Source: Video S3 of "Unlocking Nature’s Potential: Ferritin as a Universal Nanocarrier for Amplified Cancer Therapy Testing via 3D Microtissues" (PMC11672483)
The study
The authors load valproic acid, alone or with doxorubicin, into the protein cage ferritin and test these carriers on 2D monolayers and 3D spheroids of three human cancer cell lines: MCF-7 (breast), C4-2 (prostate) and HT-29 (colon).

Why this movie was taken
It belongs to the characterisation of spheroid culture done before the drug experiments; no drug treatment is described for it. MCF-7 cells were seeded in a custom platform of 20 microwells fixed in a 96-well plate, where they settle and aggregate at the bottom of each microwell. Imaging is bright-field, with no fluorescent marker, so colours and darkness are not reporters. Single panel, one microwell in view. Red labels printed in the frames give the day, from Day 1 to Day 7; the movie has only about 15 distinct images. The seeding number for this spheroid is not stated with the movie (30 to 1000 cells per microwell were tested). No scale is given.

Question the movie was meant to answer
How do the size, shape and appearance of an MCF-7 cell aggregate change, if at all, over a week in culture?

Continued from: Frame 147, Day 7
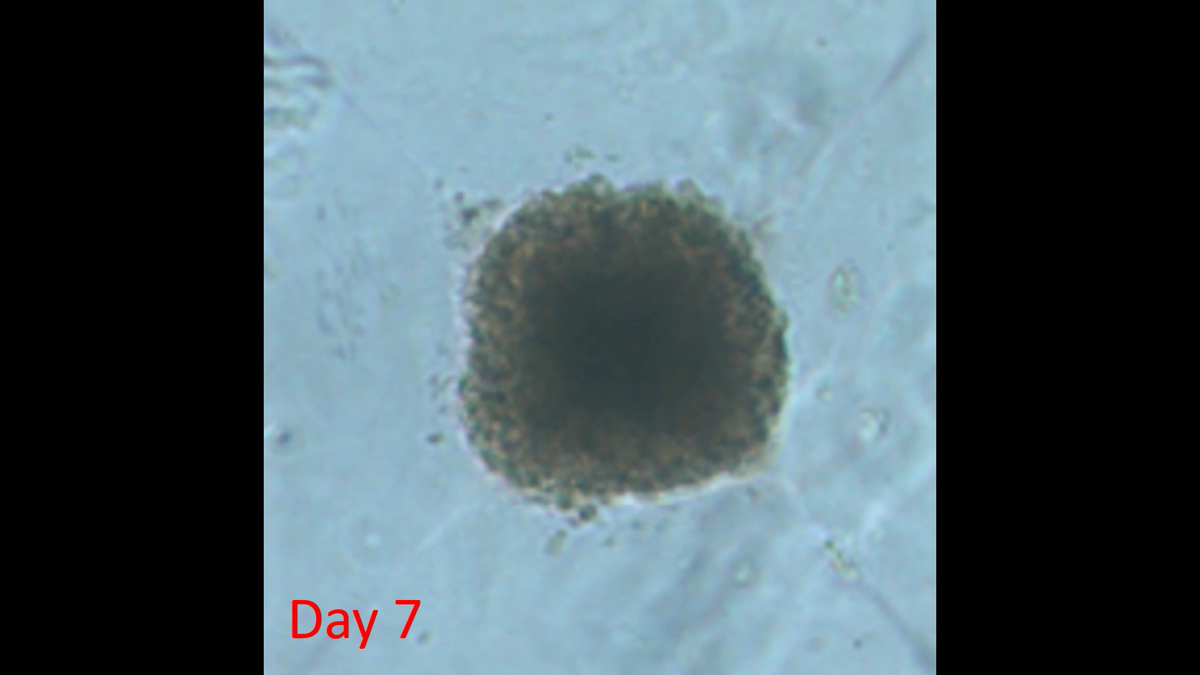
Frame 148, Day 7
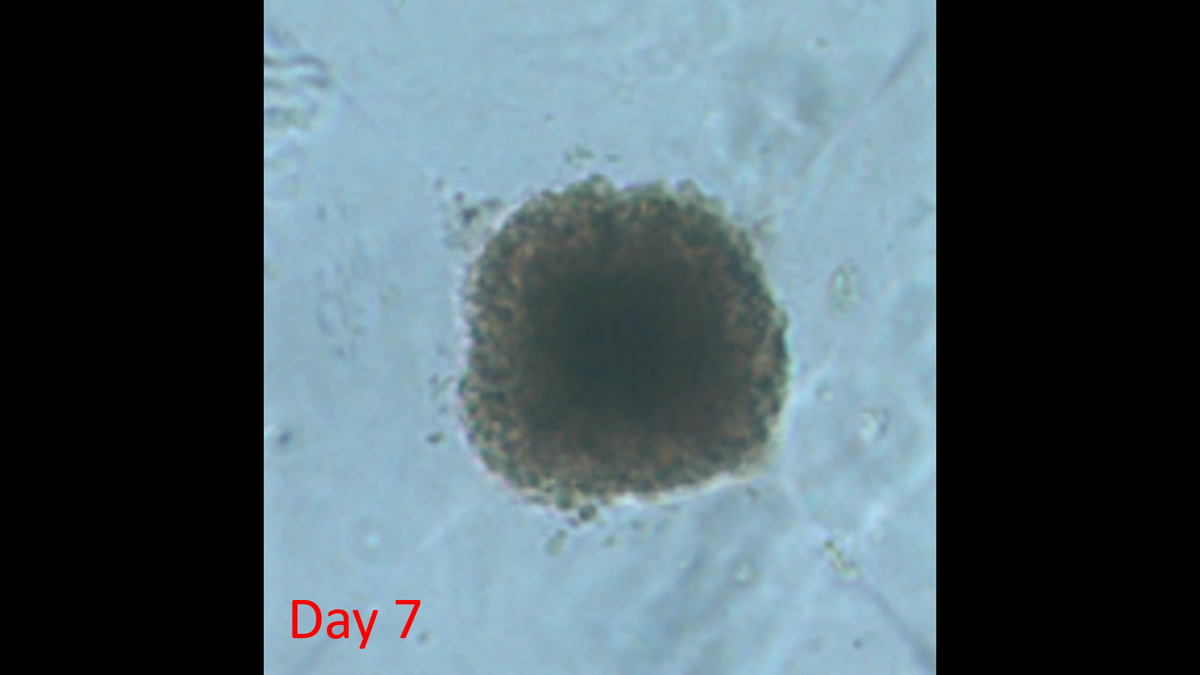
The MCF-7 spheroid shows no change: the corner reaching into the wall crease, the knobbly rim, the dark centre and every loose body around the margin keep the same form and place. This is almost certainly the same Day 7 image still held on screen, so no culture time has passed and the week's reading stands as it was.

The image therefore cannot tell whether the tissue is settling at a balance of division and loss, still drawing inward, or about to shed more cells. Later days would help, but outline alone would remain ambiguous. A side view would give volume, a division marker such as Ki-67 would show whether proliferation is concentrated in the rim, and viability and hypoxia stains would test whether the opaque centre is simply thick living tissue or is starved of oxygen.

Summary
MCF-7 cells hold together through adhesion, probably mainly E-cadherin. Cortical tension can then tighten the cluster while division enlarges it and cell loss reduces it, with the well walls limiting its shape. By Day 1 the cells had already gathered into one lobed mass with an arching sheet and a cleft. By Day 2 the cleft and most grooves had closed, and the tissue was wider, mostly along one axis, smoother-edged and squared toward the wall creases. By Day 3 it was about 20% narrower, faceted and darker, which fits compaction, possibly with gain in height. By Day 5 it had widened by roughly 30%, probably through proliferation. By Day 7 it was about 10% narrower than on Day 5, with a knobbly rim and small bodies outside, which suggests that shedding or renewed compaction offset growth. The mass stayed cohesive throughout. Days 4 and 6 are not shown, and repeated images add no culture time.

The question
The movie answers the question partly. Appearance is the clearest change: a lobed, translucent aggregate (Day 1) becomes continuous tissue (Day 2), then denser-looking (Day 3), and finally has an opaque centre and granular rim (Days 5 and 7). Shape goes from irregular to squared, to faceted, to its roundest on Day 5, then squared again, never a smooth sphere. Size does not rise steadily: the mean width of the outline rises about 13% by Day 2, falls about 20% by Day 3, rises about 30% by Day 5 and falls about 10% by Day 7, ending some 7% above Day 1 and slightly below Day 2. Volume, viability and the causes remain unknown, because this is one spheroid seen from above, without scale or markers, under varying focus and illumination.

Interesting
First, opacity rose far more than width between Days 1 and 7. The tissue may have thickened or packed more tightly, so width alone would underestimate growth. I am moderately confident, since illumination varied. Side-view or light-sheet volumes with nuclear counts would test it.

Second, the corners point along the wall creases from Day 2 onward, but their sharpness does not follow size: they are faintest on Day 5, when the spheroid is widest, and clearer again on Day 7, after it narrowed. The walls may set the corners early, with growth and tension filling out the sides and later loss exposing them again. Confidence is low. Round-bottomed or non-adhesive wells, with and without a myosin inhibitor such as blebbistatin, would separate confinement from tension.

Third, the sharp, smooth margin of Day 2 became knobbly by Day 7, with small bodies nearby, as the outline shrank. In the paper's companion movies of C4-2 and HT-29 cells, also one spheroid each, the outline was larger on Day 7 than on Day 5. Surface MCF-7 cells may therefore be loosening or dying, though dividing cells could also roughen the rim, and seeding and magnification may differ between movies. The roughening is fairly clear, but its cause is not. E-cadherin, Ki-67 and cleaved caspase staining, plus viability tests on the loose bodies, would distinguish these.

